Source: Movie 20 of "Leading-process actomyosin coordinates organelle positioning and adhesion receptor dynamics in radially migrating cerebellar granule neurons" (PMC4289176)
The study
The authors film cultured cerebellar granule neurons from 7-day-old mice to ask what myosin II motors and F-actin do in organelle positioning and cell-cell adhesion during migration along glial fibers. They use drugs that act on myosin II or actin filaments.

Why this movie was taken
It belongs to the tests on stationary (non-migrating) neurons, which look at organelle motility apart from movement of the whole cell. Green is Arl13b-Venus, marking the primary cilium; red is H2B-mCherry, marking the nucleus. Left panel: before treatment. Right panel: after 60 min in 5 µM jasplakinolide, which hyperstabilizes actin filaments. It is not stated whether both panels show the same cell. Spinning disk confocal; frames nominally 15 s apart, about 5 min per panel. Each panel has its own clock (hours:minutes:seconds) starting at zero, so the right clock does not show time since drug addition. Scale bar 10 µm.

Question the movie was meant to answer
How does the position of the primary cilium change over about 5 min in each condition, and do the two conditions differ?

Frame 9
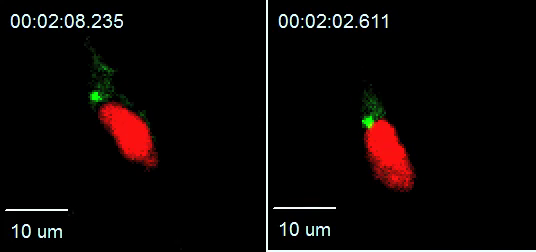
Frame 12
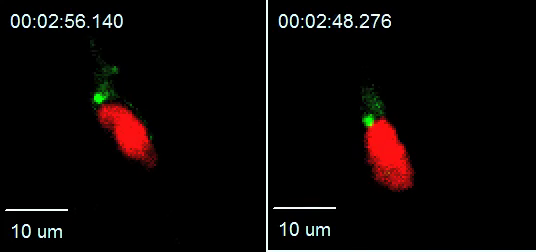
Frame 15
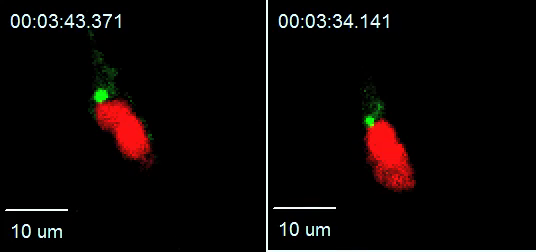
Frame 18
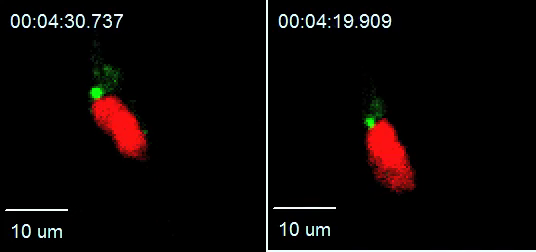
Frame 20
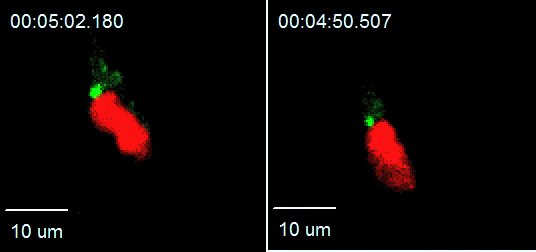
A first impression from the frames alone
The nucleus may be feeding forward through a nearly fixed constriction in a cell classed as stationary. Seen: a waist appears around frames 11-14 and returns as a deep notch on one flank in frames 19-20. Judged by eye, the notch shifts little compared with the advance of the cilium-facing tip. Meanwhile the near lobe broadens and brightens, and the far lobe shortens and loses its faint tail. Inference: nuclear material may be passing from rear to front through a local ring or stiff zone, rather than the nucleus simply bending. Known: nuclei deform when they pass actomyosin-rich or physically narrow zones, but such passage would be unexpected in a non-migrating soma on open culture. The waist becomes shallower in frames 16-18, so there may be two squeezing episodes or a roll.

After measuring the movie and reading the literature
A neuron's nucleus slides forward past a side notch
In one of one untreated neuron examined here, called stationary by its authors, the nucleus stretches toward its cilium while a shallow, mostly one-sided dent shifts back along it, so about half of the visible DNA label ends up ahead of the dent; a rolling or bending nucleus could look the same.

The decisive tests are missing. There is no z-stack, no substrate or membrane marker and no actin, myosin or lamin label, so the cause of the dent and the 3D shape are untested. What follows concerns one cell.

The nucleus changes shape as the reader described. It is compact for two minutes, lengthens toward the cilium in frames 8-10, and from frame 11 carries a lower-left dent. The dent is 1.0-1.3 µm deep in frames 11-15, against 0.3-0.5 µm of ordinary irregularity in frames 1-8; it becomes shallower in 16-18 and deepens again in 19-20.

Does the dent ride with the nucleus? Over frames 11-20 it does not. Tip-to-dent distance grows from 2.9 to 6.2 µm and dent-to-rear falls from 7.5 to 5.9 µm, neither affected by stage drift. The result survives leaving out frames 19-20, but not restriction to frames 11-16, because the dent steps back toward the tip in frame 16. 'Nearly fixed' is loose: in the image the dent drifts rearward at 0.4-0.6 µm/min while the tip advances at 0.85, and it recedes from the cilium by 2.5 µm. H2B signal ahead of it rises from 18% to 55%.

Several measurements oppose feeding through a constriction. The dent is mostly one-sided, the nucleus never narrows below about 4.2 µm, and in frames 19-20 the flank dents are offset by about 3 µm. Total H2B is not conserved, a third to a half of pixels are clipped, and when the deep dent returns both sides brighten together. Between frames 1-8 and 18-20 the front gains 114 units and the rear loses 84, compatible with transfer but not proof. Roll or bending is thus almost as likely as passage past a dent: about 43% against 45%.

The surprise about a 'stationary' cell also shrinks. Migrating means moving more than two cell-body lengths, so a few micrometres in five minutes is permitted by the inferred converse. Movie 10's pre-treatment neuron also advances, front 5.6 µm and rear 3.4 µm, with a concavity tending forward. A comparable dent passage was found in 0 of 5 other movies.

The paper does not discuss this in the passages read, yet Figure 7C 'Pre' displays a notched nucleus that appears to be this cell. Reviews already describe rotating, deforming granule-cell nuclei and myosin-driven squeezing in interneurons. This is a new instance of known behaviour, with no direct support for a ring.

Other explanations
1. Rotation, tilt or bending of a soft nucleus, the dent being changing curvature in section or projection: about 43%. FOR: round-to-long change in frames 7-10; intensity dips in frames 10-12 and 16-17; simultaneous rise on both sides in frames 18-20; offset flank notches; granule-cell nuclei rotate often (review PMC7080992). AGAINST: sustained rise of the front fraction; steady edge gradient 46-50, so gross defocus is unlikely. Not separable from the leading reading without z-stacks.
2. A fixed chromatin fold carried with the nucleus: about 5%. AGAINST: fractional position 0.28 to 0.52. FOR: over frames 11-16 alone the shift is not significant. Movie 10's concavity looks more like this.
3. Stage drift or display artefact: about 3%. Drift cannot alter tip-to-notch distance; 6 thresholds used. The jasplakinolide panel is steady (AR 2.07-2.31, shift 0.4 µm) but was recorded separately.
4. A symmetric contractile ring, counted apart from the leading reading: about 4%. AGAINST: mainly one-sided, about 1 µm deep, minimum width 4.2 µm.

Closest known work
Nearest opened: PMC7080992 (review, passages). It reports from Wu et al. 2018 that migrating granule-cell nuclei rotate often and that nuclei deform extensively at interstitial constrictions. Same: soft, mobile neuronal nuclei. Differs: migrating cells, tissue constrictions. Left as new: a dent shifting back through an advancing nucleus in one neuron scored as stationary.
PMC7490296 (review, passages): myosin II-dependent squeezing of the nucleus from behind in interneurons; in granule cells F-actin does not accumulate at the rear. Same: squeezing with advance. Differs: site, cell type.
PMC11310688 (passages): granule-cell nuclei advance with frequent backward steps. Differs: no waist in the passages read.
PMC5331215 (passages): granule-cell nucleokinesis; nothing relevant returned for deformation terms.
PMC11790904 (passages): rear actomyosin pushes the interneuron nucleus.
PMC10617605, PMC4796365 (not opened; abstract openings): nuclei passing external constrictions in other cells.
PMC6275330 not available. Wu et al. 2018 itself was not opened.

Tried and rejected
A check mis-read the scale (268 px instead of 62 px per 10 µm); its µm values were discarded. Axis-width minimum alone detects the oblique waist poorly; convexity-defect depth on each flank was used instead. Applied to Movie 18, this finds no lasting notch (0.67 µm at most, sites scattered). An earlier threshold-100 run gave notch drift 0.54±0.19 µm/min, in line with 0.62±0.18. Added test without frames 19-20: rearward shift through the nucleus holds, image-frame drift is no longer significant; 11-16 alone fails. 'Fixed relative to the cilium' is rejected. Balanced transfer during the second notch is rejected: both sides brighten from frame 18 to 20. Movie 19 pre-treatment: by eye, a dim lobe near the cilium shrinks and the nucleus moves away. Movie 8: near-round, AR 1.10-1.32. Movie 11: 2.5 min per frame, too slow for this event; no lasting waist seen. Movies 8, 10, 18 and 19 decoded as one panel only, so their 60-min halves were not compared.

